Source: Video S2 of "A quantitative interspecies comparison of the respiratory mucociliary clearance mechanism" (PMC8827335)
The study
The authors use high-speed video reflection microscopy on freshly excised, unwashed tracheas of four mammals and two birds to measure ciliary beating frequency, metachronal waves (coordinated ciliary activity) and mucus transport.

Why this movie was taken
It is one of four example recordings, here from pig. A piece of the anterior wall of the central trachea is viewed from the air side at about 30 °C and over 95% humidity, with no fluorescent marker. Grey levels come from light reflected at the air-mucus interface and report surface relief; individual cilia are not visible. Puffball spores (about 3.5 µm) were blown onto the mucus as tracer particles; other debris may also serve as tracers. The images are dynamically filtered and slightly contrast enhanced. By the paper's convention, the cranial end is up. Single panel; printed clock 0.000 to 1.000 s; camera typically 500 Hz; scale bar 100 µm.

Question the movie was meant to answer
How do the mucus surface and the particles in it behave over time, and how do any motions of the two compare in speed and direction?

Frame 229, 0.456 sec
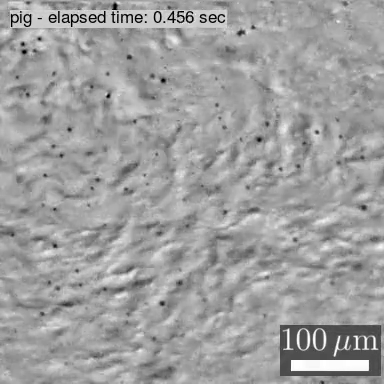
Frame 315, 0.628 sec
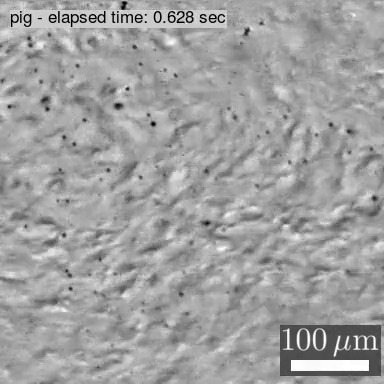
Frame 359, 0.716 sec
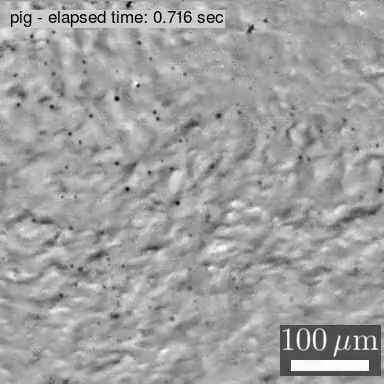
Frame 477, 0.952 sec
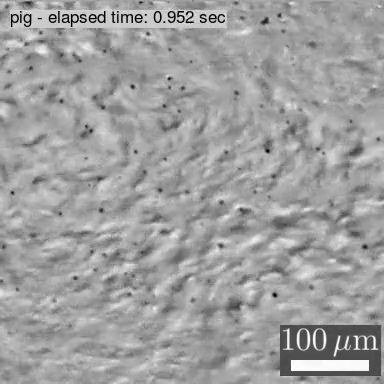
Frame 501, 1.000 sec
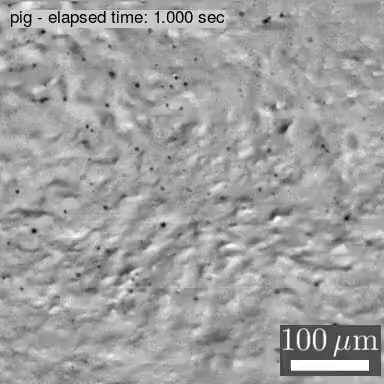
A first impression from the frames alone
A spore pair closes to about half its spacing in a step of roughly one beat, then stays closed and turns. Seen in the close-ups: the pair keeps a spacing of about 20 µm from about 0.34 to 0.63 s. It then closes to about 10 µm by about 0.74 s because the leading spore nearly stalls while the trailing one continues. It does not reopen. Until 1.0 s both advance together at about 9 µm spacing, and the line joining them turns from transverse to clearly oblique. Inference: the mucus here takes up strain in a discrete, non-recoiling event plus local rotation, as if it yielded or folded, rather than stretching elastically and smoothly. The pair passes next to the pulsing dome at that time, which may act as an obstacle or a differently directed push.

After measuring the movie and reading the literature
One spore surges and catches up its neighbour
In one film of pig tracheal mucus, a spore that had been carried 6-9 micrometres per ciliary beat moved about 16 in one beat and halved its spacing to a neighbour about 8 micrometres to the side, with no rebound in the remaining 0.27 s; why it surged is not known.

One pair of spores in the right middle field was followed through the whole pig movie. The first reader saw a real event. The pair kept about 20 µm until 0.636 s, lost about 9 µm in roughly one 10.25 Hz beat, and stayed near 9 µm to the end. Close-ups show two separate dots, so neither was lost and replaced.

One part was wrong. The leading spore did not stall (75 to 60 µm/s). The trailing spore surged from 73 to 163 µm/s, covering 16 µm in a beat after six of 6-9 µm.

From 0.636 s the geometry is simple. Along the travel direction the lead shrank from 17.2 to 6.9 and finally 1.7 µm; across it the spacing held at 8.2 ± 0.7 µm. Drawing level on a parallel track shortens and turns the joining line together, so the turning is not separate evidence of folding. Earlier in the film the crosswise spacing did change, from up to 16.4 to about 8 µm.

The cause is untested. Depth is not recorded, no independent spore crossed the spot, and the nearest other spore in the strain fit is 43 µm away. The 14 neighbouring tracks predict almost no closing where 9.5 µm in x was observed, which speaks against a contracting patch of 50-100 µm. But residuals are large, and yielding within about 40 µm is not excluded. The adjacent dome may contribute; phase maps did not decide.

The event is not unique here. Up to 15 of 65 tracked pairs closed by at least 8 µm in a beat, with some weak tracks among them; several look genuine by eye. Of 27 closings over 4 µm, 5 recovered more than half in the next beat and 22 did not. Non-recovery is thus common but not universal; for this pair it is seen for only 0.27 s. Against a general sliding picture, relative changes over all close pairs are as large across the flow as along it.

No other movie is a fair test: 0 of 3. Four sheep pairs changed little (1.2-2.4 µm per 50 frames), which shows tracking can return a quiet result, but they are 37-77 µm apart in slower mucus.

The parts of the source paper read, and Figs 2, 3, 4 and 11, show only averaged velocities; Figs 1 and 5-10 were not viewed. Variable bead speeds in excised pig trachea are known. What remains is a well-resolved single example of uneven transport: about one beat long and without recoil within the film, but not shown to be yielding or folding.

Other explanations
The shares overlap and need not sum to 100%.
1. Local yielding or folding within about 40 µm (about 20%). For: the step lasts one beat and stays closed for 0.27 s; no neighbour lies close enough to exclude it. Against: constant crosswise spacing; no fold seen in close-ups. Not separable from viscous sliding without force or longer film.
2. Different depths, passing in projection (about 20%). For: neighbouring spores differ strongly in speed. Against: similar contrast after 0.4 s (dark-spot strength 41-48 and 35-50), but contrast is not a depth measure. Untested.
3. The pulsing dome as a local push (about 20% as a contributor). For: the pair lies on its lower rim in frames 300 and 345, just before and during the surge. Against an obstacle: the leading spore was not stopped. Phase maps were too patchy to decide. A fixed fast spot is untested.
4. Tracking swap, codec or drift artefact (under 3%): near-complete tracks and clear dots.
5. Field-wide surge (under 3%): the all-track median stayed at 118-124 µm/s around the event. The local median did rise from 97 to 115 µm/s (16 and 18 tracks), too little to explain a doubling.

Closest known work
Nearest: PMC5434541 (passages opened), excised pig and sheep trachea by X-ray. Same: wide variability in the transport rate of individual beads in the same tissue. Differs: larger beads, 15 s analysis blocks, and clustered particles are said normally to move at similar speed. Left as new: a one-beat, frame-by-frame example of a spore surging past its usual stroke beside a neighbour that did not, in one film.
PMC8620232 (passages opened): pig mucus is structurally varied and stained bundles move intermittently; much slower, not resolved per beat or per spore pair.
PMC9060506 (passages opened): abrupt recoil of microdisks in cystic fibrosis pigs, the contrasting elastic outcome at centimetre scale.
PMC13672628 (passages opened): same group and spores, on cell cultures; paths are fitted with a smooth spline to get speed, and the passages read give no pair spacing.
PMC13345036 (passages opened): newborn pig explants; mucus motion called heterogeneous; no pair test in the passages read.
PMC5799192, PMC5510807, PMC12779159: search openings only, not opened.

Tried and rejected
Regional contraction at 50-100 µm scale: not supported by the 14-track fit, but smaller scales are untested and residuals are large. Field-wide surge: rejected. Fixed fast spot: not testable. Phase boundary at the site: undecided. General lengthwise sliding: came out against (SD 5.9 along, 5.6 µm across). Sheep as a rigid-sheet contrast: withdrawn, because pairs are wider apart and transport is about a third as fast (25-50 against a median 116 µm/s), so less change per 0.1 s is expected. A first script failed on one missing frame and was rerun with it filled.

